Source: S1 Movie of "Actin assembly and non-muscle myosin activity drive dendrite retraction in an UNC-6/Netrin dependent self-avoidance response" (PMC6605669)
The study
PVD is a sensory neuron with an ordered dendritic tree: 1° dendrites run lengthwise from the cell body, 2° branches run dorsal-ventrally, each 2° branch ends in a T-junction with two 3° dendrites pointing anterior or posterior, and 4° branches come last. 3° dendrites of neighbouring trees rarely overlap in the mature neuron. The authors use mutants, PVD-expressed transgenes and live imaging to ask which signals and cytoskeletal proteins set the length of these dendrites.

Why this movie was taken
It is the wild-type reference, to be compared with a strain expressing an altered UNC-5 receptor in PVD. Immobilised late L3 to early L4 larva; PVD is labelled with GFP, shown in a single panel in a false-colour intensity scale (apparently dark purple low, yellow-white high; the scale is not explained). Green arrows mark tips of 3° dendrites. Spinning disk confocal, 100X objective, denoised; one frame about every 15 s for about 240 s, clock at top left. Scale bar 25 µm.

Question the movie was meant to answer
What, if anything, do the tips of wild-type 3° dendrites do over about four minutes?

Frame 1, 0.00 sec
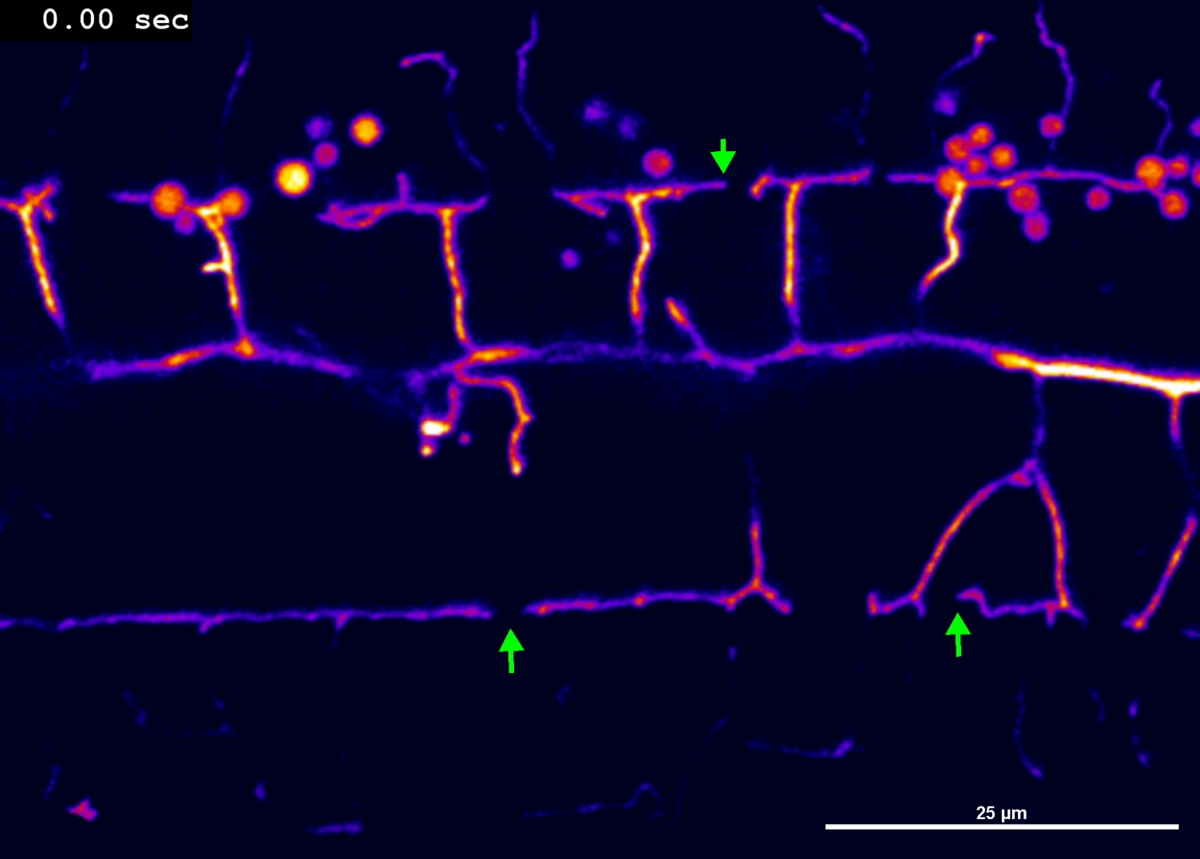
PVD is building a sensory arbor that covers the body wall without its own branches overlapping, and this late L3/early L4 tree already has most of its order. The 1° dendrite runs lengthwise, with 2° branches leaving it dorsally and ventrally. Many turn at T-junctions into 3° dendrites, which form two broken lines parallel to the 1°. In other work, epidermal SAX-7/L1CAM and its partners guide these branches through the receptor DMA-1, and actin assembly drives outgrowth (PMC8290545). UNC-6/Netrin, UNC-40 and UNC-5 have been implicated in keeping sister 3° dendrites apart.

Neighbouring 3° dendrites now face each other across gaps of roughly 1.5–2.5 µm at the marked sites. One marked gap lies between the two arms of a forked 2° branch, so both sides belong to the same local tree. Faint processes beyond both 3° lines are probably young 4° branches, while short stubs suggest that branching is unfinished. The round bodies are probably autofluorescent granules rather than PVD.

GFP reports dendrite volume and focus, not actin or UNC-5 activity, and the dim breaks in the 1° are probably out-of-focus stretches. A single frame cannot tell whether tips are growing, stalled or retreating after contact. The movie tests this, giving the baseline for altered UNC-5.

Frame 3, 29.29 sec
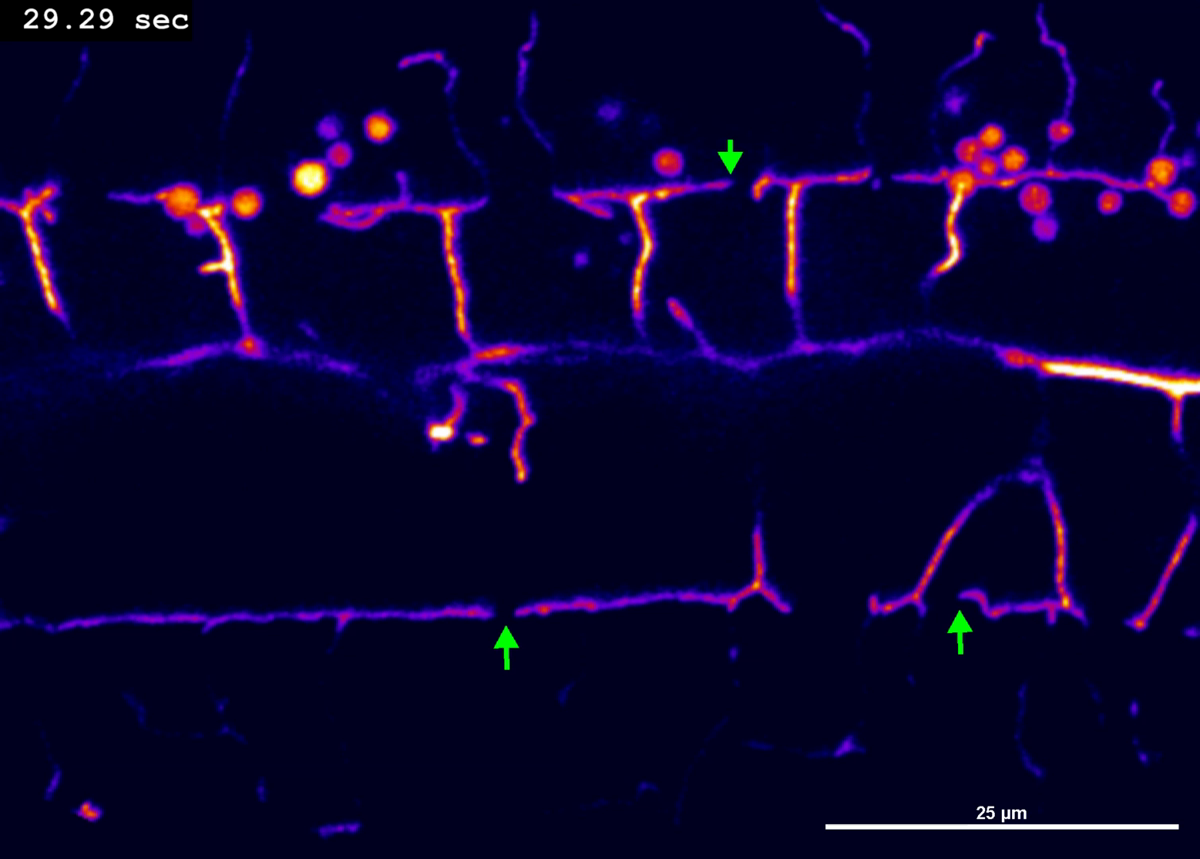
PVD is still extending its 3° dendrites, and one side of a gap can grow while the other stays put. Along the lower 3° line, the tip from the T-junction tree advances about 0.7–0.8 µm toward its neighbour, mostly in the first 15 s, narrowing the gap from roughly 2.7 to 1.8 µm. The facing tip barely moves. In the upper marked pair one tip gains perhaps 0.4 µm, close to the resolution limit, while the tip inside the forked tree holds. No marked pair has visibly touched, so contact-triggered retraction is not yet tested.

The advancing tip's T-junction stays in place, which argues for growth rather than sliding of the whole branch. Local actin assembly probably pushes the membrane forward, though GFP cannot show it.

The round granules shift together by about 1 µm past nearly stationary dendrites, supporting their placement in another tissue, possibly gut. The 1° dendrite dims as a focus change, not a loss of dendrite, would explain.

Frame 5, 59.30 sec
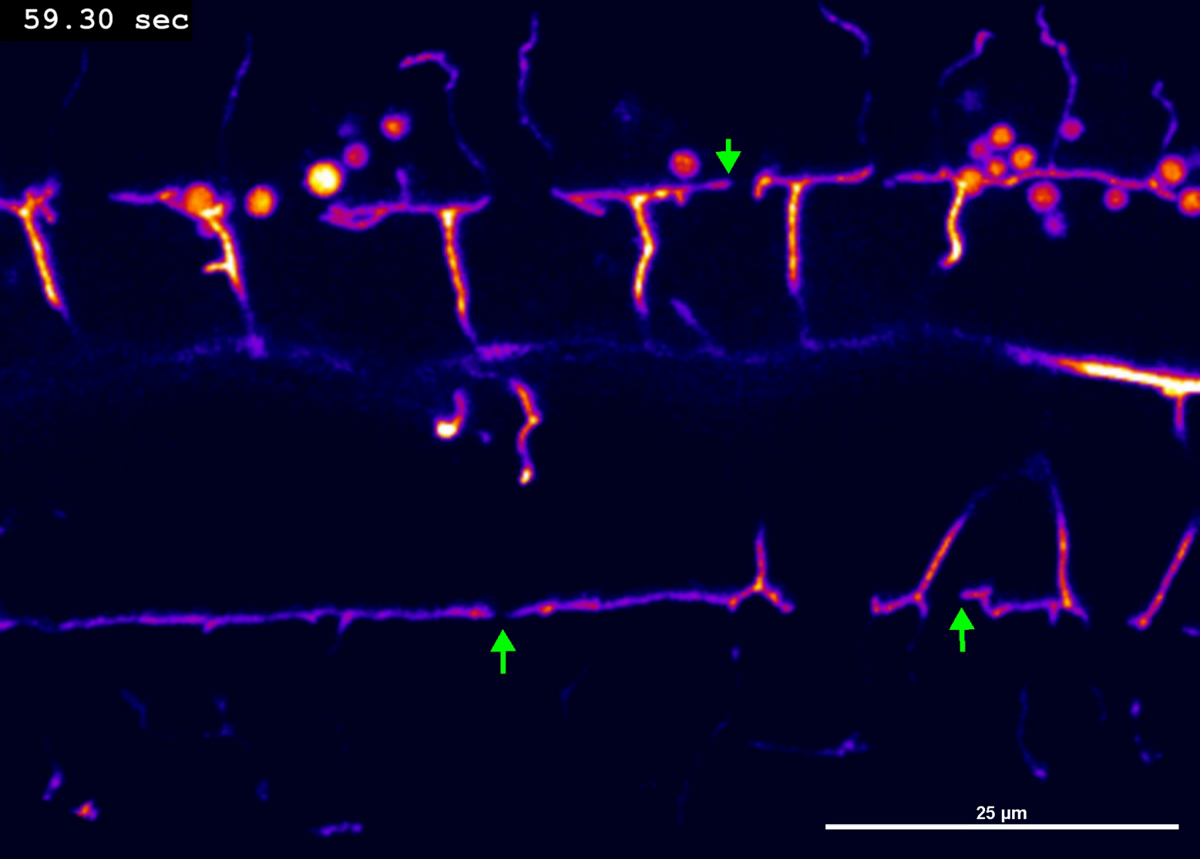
The 3° dendrite from the lower T-junction tree continues toward its neighbour, and most of this interval's advance comes in the last 15 s, so it grows in bursts. It gains about 0.5 µm as a dim, tapered tip, probably a thin actin-based protrusion, while the facing tip again holds. The gap is now about 1 µm between the brighter ends and perhaps half that between the dimmest ones, so a process too thin or dim to resolve could already bridge it. No contact is resolved and neither tip has retreated, so approach to this distance has not yet triggered visible withdrawal.

The upper marked tip holds, but the same dendrite puts out a stub about 1 µm long some 3–4 µm behind it, distinct by the end of the interval. It could be a young 4° branch or an exploratory filopodium. Inside the forked tree the hooked tip does not advance, while its bend swells into a slight bump on the far side. Growth therefore occurs along shafts as well as at ends.

The 1° dendrite, the apex of the fork and the proximal 2° segments dim together over wide areas, which fits focal drift rather than pruning. The bright spot at the end of one central 2° branch could be a swollen tip or a segment turning along the optical axis.

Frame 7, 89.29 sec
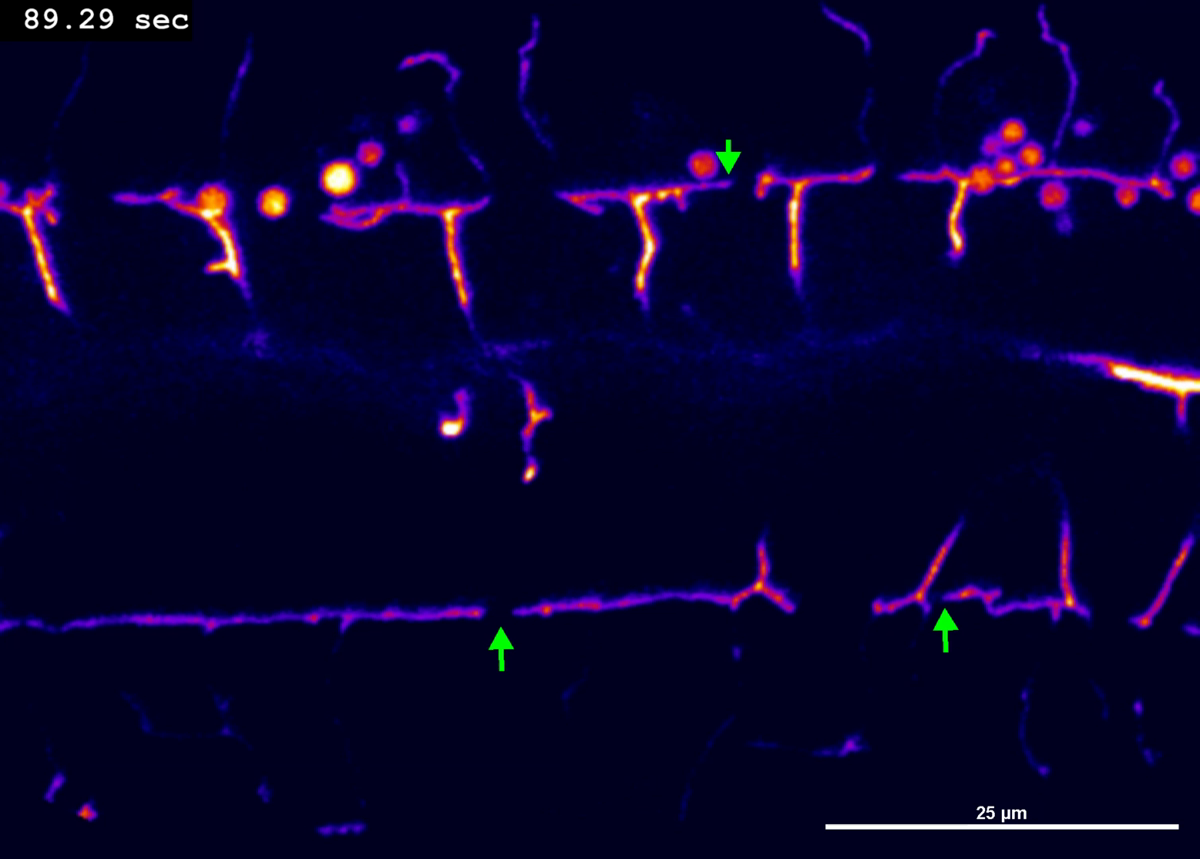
The closest pair of 3° dendrites now backs apart, so these tips can retract as well as grow. The tip that had held still withdraws first, by about 0.4 µm in the first 15 s, while the leading end of its advancing neighbour stays out. In the next 15 s both shorten by about 0.3 µm, and the gap reaches nearly 2 µm. In other work, wild-type 3° dendrites retract once their ends contact sister branches, and UNC-6 signalling is implicated (PMC11333003). This sequence, starting just after the closest approach, fits that response to a brief touch. No contact was resolved, however, so spontaneous retraction remains possible, and focal drift could hide so thin an end. Shortening probably reflects actin loss or actomyosin pulling, which GFP cannot distinguish.

Inside the forked tree, the hooked dendrite instead grows about 1.4 µm toward its sister, mostly in the last 15 s, narrowing that gap to about 1 µm. Its bend also sends out a short spur in the opposite direction, longest midway through the interval, so one dendrite can extend on two sides at once. In the upper pair the marked tips hold and the new stub persists. A central 2° branch also pushes out a short side spur at its bend, possibly a filopodium.

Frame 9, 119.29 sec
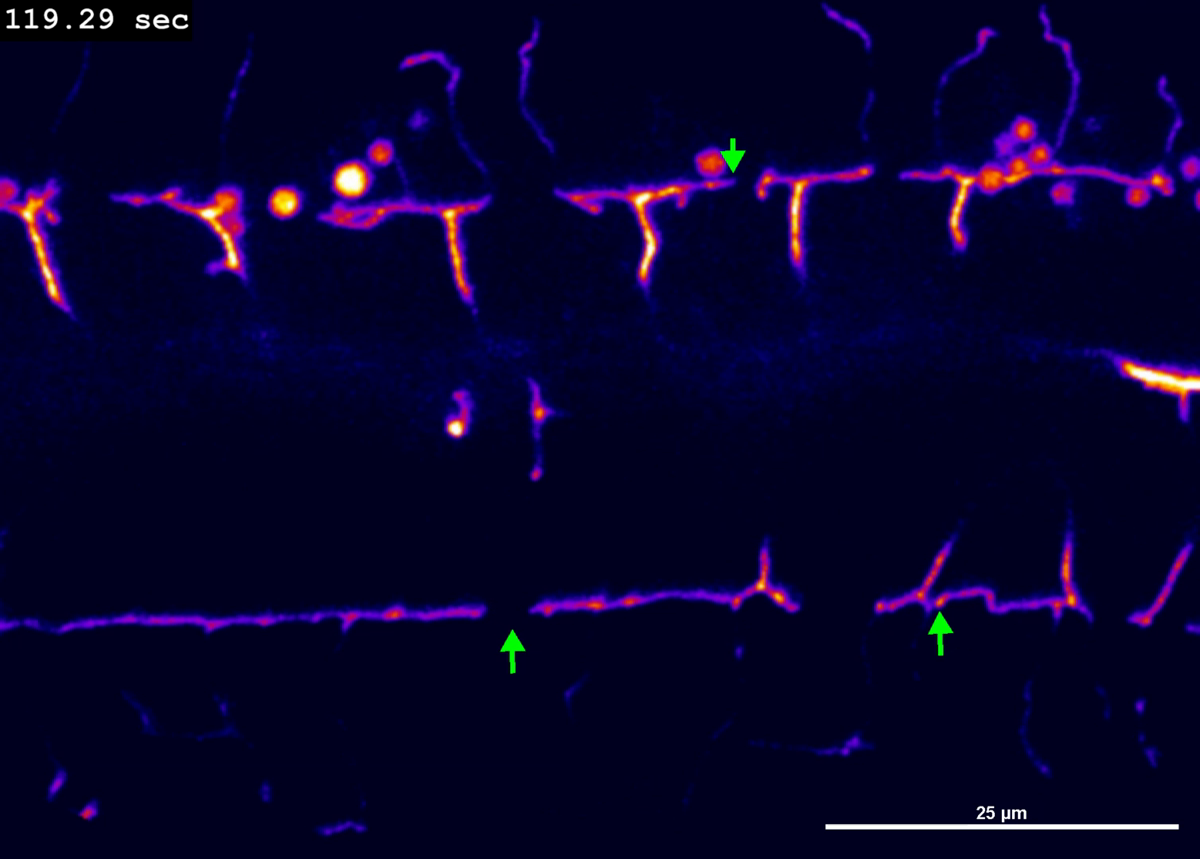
The PVD neuron now has one 3° dendrite retracting from its neighbour while another pair meets, so the tips are being controlled locally. At the lower gap, the dendrite that had been advancing shortens by about 1.2 µm, somewhat faster in the first 15 s, while the facing tip holds. The gap widens from nearly 2 to about 3 µm, erasing the earlier approach. Its T-junction barely moves and the remaining shaft stays sharp, so retraction fits better than focal drift. Withdrawal therefore continues well after the closest approach, as a lasting repulsive response would, though spontaneous actin loss could do the same.

Inside the forked tree, the hooked dendrite keeps growing while the spur at its bend disappears. A narrow gap still separates it from its sister midway through the interval, and its tip then merges with the short side branch at the sister's base. This is the first apparent contact, although light microscopy cannot prove that the membranes touch. No recoil follows yet, so this pair gives the best test of contact-triggered retraction. In the upper pair the tips hold and the stub remains.

The side spur on the central 2° branch dims along with that branch's terminal spot, so focus change may explain both.

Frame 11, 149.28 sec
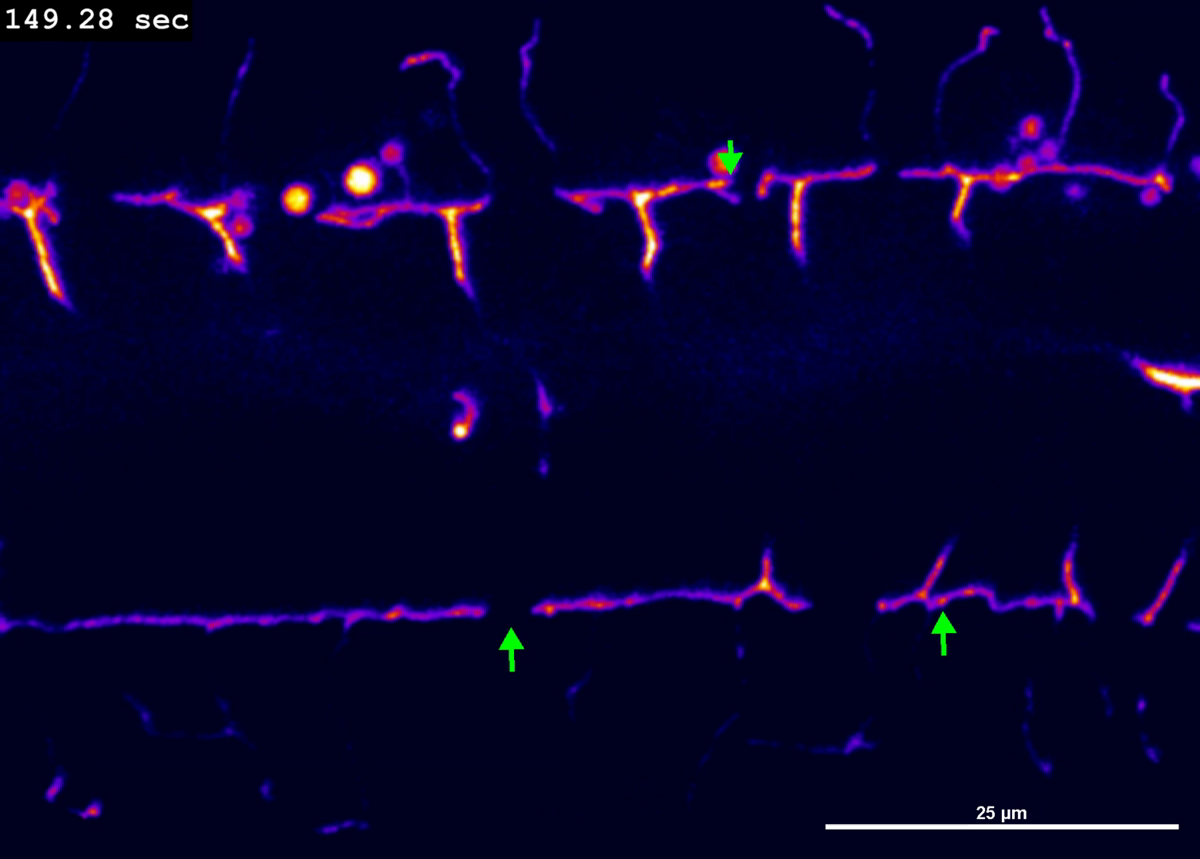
The PVD neuron has mostly paused at its closest 3° pair, while the dendrites that met inside the forked tree stay together. At the lower gap both tips hold at about 3 µm, so the neuron neither resumes growth nor retracts further. The earlier withdrawal therefore lasted at least 30 s instead of being followed at once by a new approach.

The hooked dendrite still merges with its sister's base, with no recoil about 30 s after apparent contact. If the membranes really touch, contact does not always trigger immediate retraction; the processes could instead pass at slightly different depths.

Elsewhere, tips keep exploring. The lower T-junction tree's opposite arm grows about 0.7 µm into a wider gap, so one tree can extend one arm while the other rests. In the upper pair, a short prong appears at one tip, mostly in the last 15 s, as a nearby stub on the same dendrite disappears. Local actin turnover probably drives both, although refocusing could alter such small processes.

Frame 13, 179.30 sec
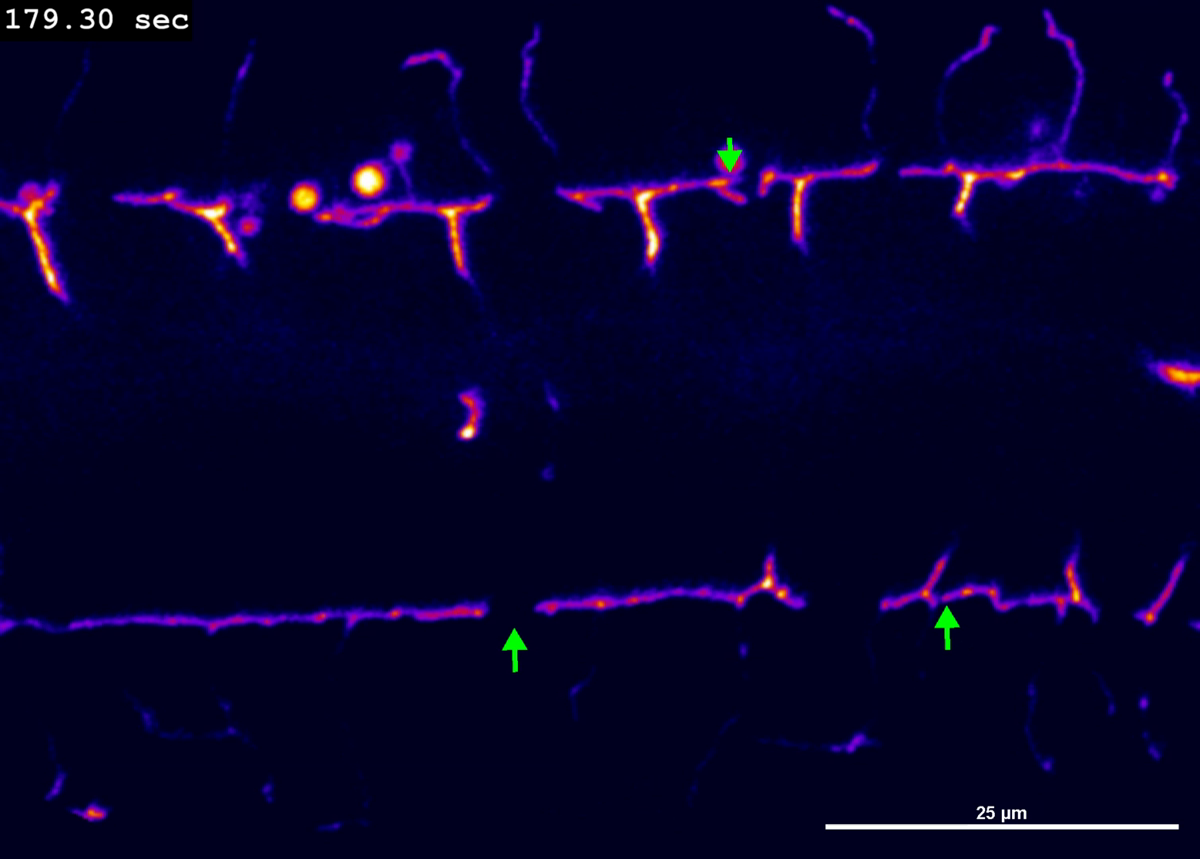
PVD's first touching pair of 3° dendrites now looks less firmly joined, but it does not clearly let go. Inside the forked tree, the link between the hooked dendrite and its sister's base weakens over both 15 s steps, to a dim neck about half a micrometre long. The neck stays well above background, unlike the open gap before the pair met. A tip beginning to withdraw 45–60 s after apparent contact would look like this, through local actin loss or actomyosin pulling. A thin link moving slightly out of focus would look the same, so this is not good evidence for delayed self-avoidance.

The lower T-junction tree's opposite arm shortens by about 0.6 µm, mostly in the last 15 s, cancelling most of its recent growth. It does so facing a wide gap, so tips can also retract with no visible contact. The lower marked gap holds at a little over 3 µm, extending that pause to around a minute. In the upper pair, the new prong persists and lengthens by about 0.4 µm, supporting real exploratory outgrowth.

The 1° dendrite, proximal 2° ends and nearby granules dim together, as continued focal drift would produce.

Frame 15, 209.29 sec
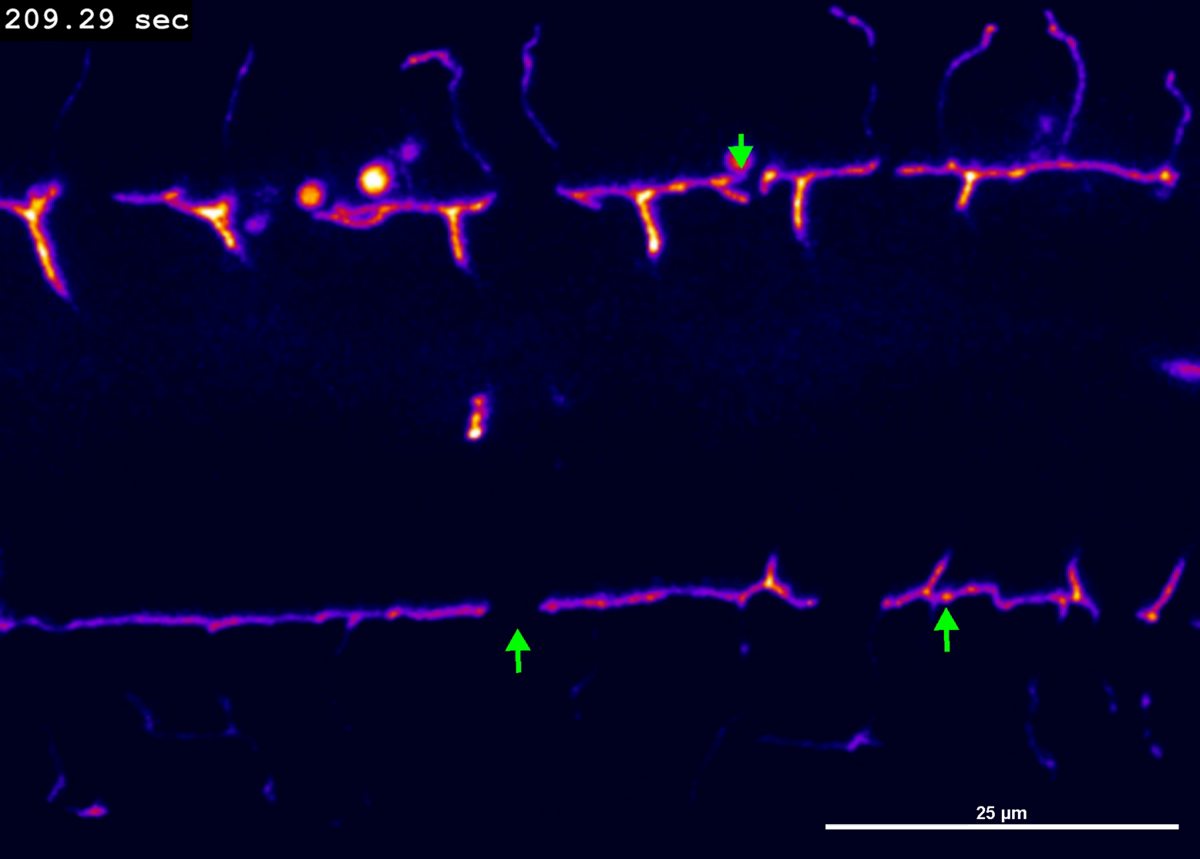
PVD's first touching pair of 3° dendrites stays together, and the dim neck between them fills in again. Inside the forked tree, the link brightens in each 15 s step, ending with a bright spot where the hooked dendrite meets its sister's base. The pair has now been apparently joined for about 90 s without a clear recoil. The tip may probe and press repeatedly, or a thin link may have moved out of and back into focus; neither reading shows contact-triggered retraction here.

The lower T-junction tree's opposite arm grows again, gaining about 0.8 µm, with more of it in the first 15 s, while its junction stays put. It has now grown, shortened and regrown without visible contact, which probably reflects alternating local actin assembly and loss. In other work, PVD filopodia also pass through rounds of growth and retraction (PMC13246438). The same tree's other arm does not resume its approach, and the marked gap stays a little above 3 µm.

In the upper pair, the forked tip keeps both its prongs. The lower one barely changes, while the dimmer upper one seems to lengthen by about 0.3 µm toward the neighbour, though a granule lying over it makes this uncertain. PVD is therefore still adjusting individual tips rather than the whole tree. Further dimming of the 1° dendrite fits continued focal drift.

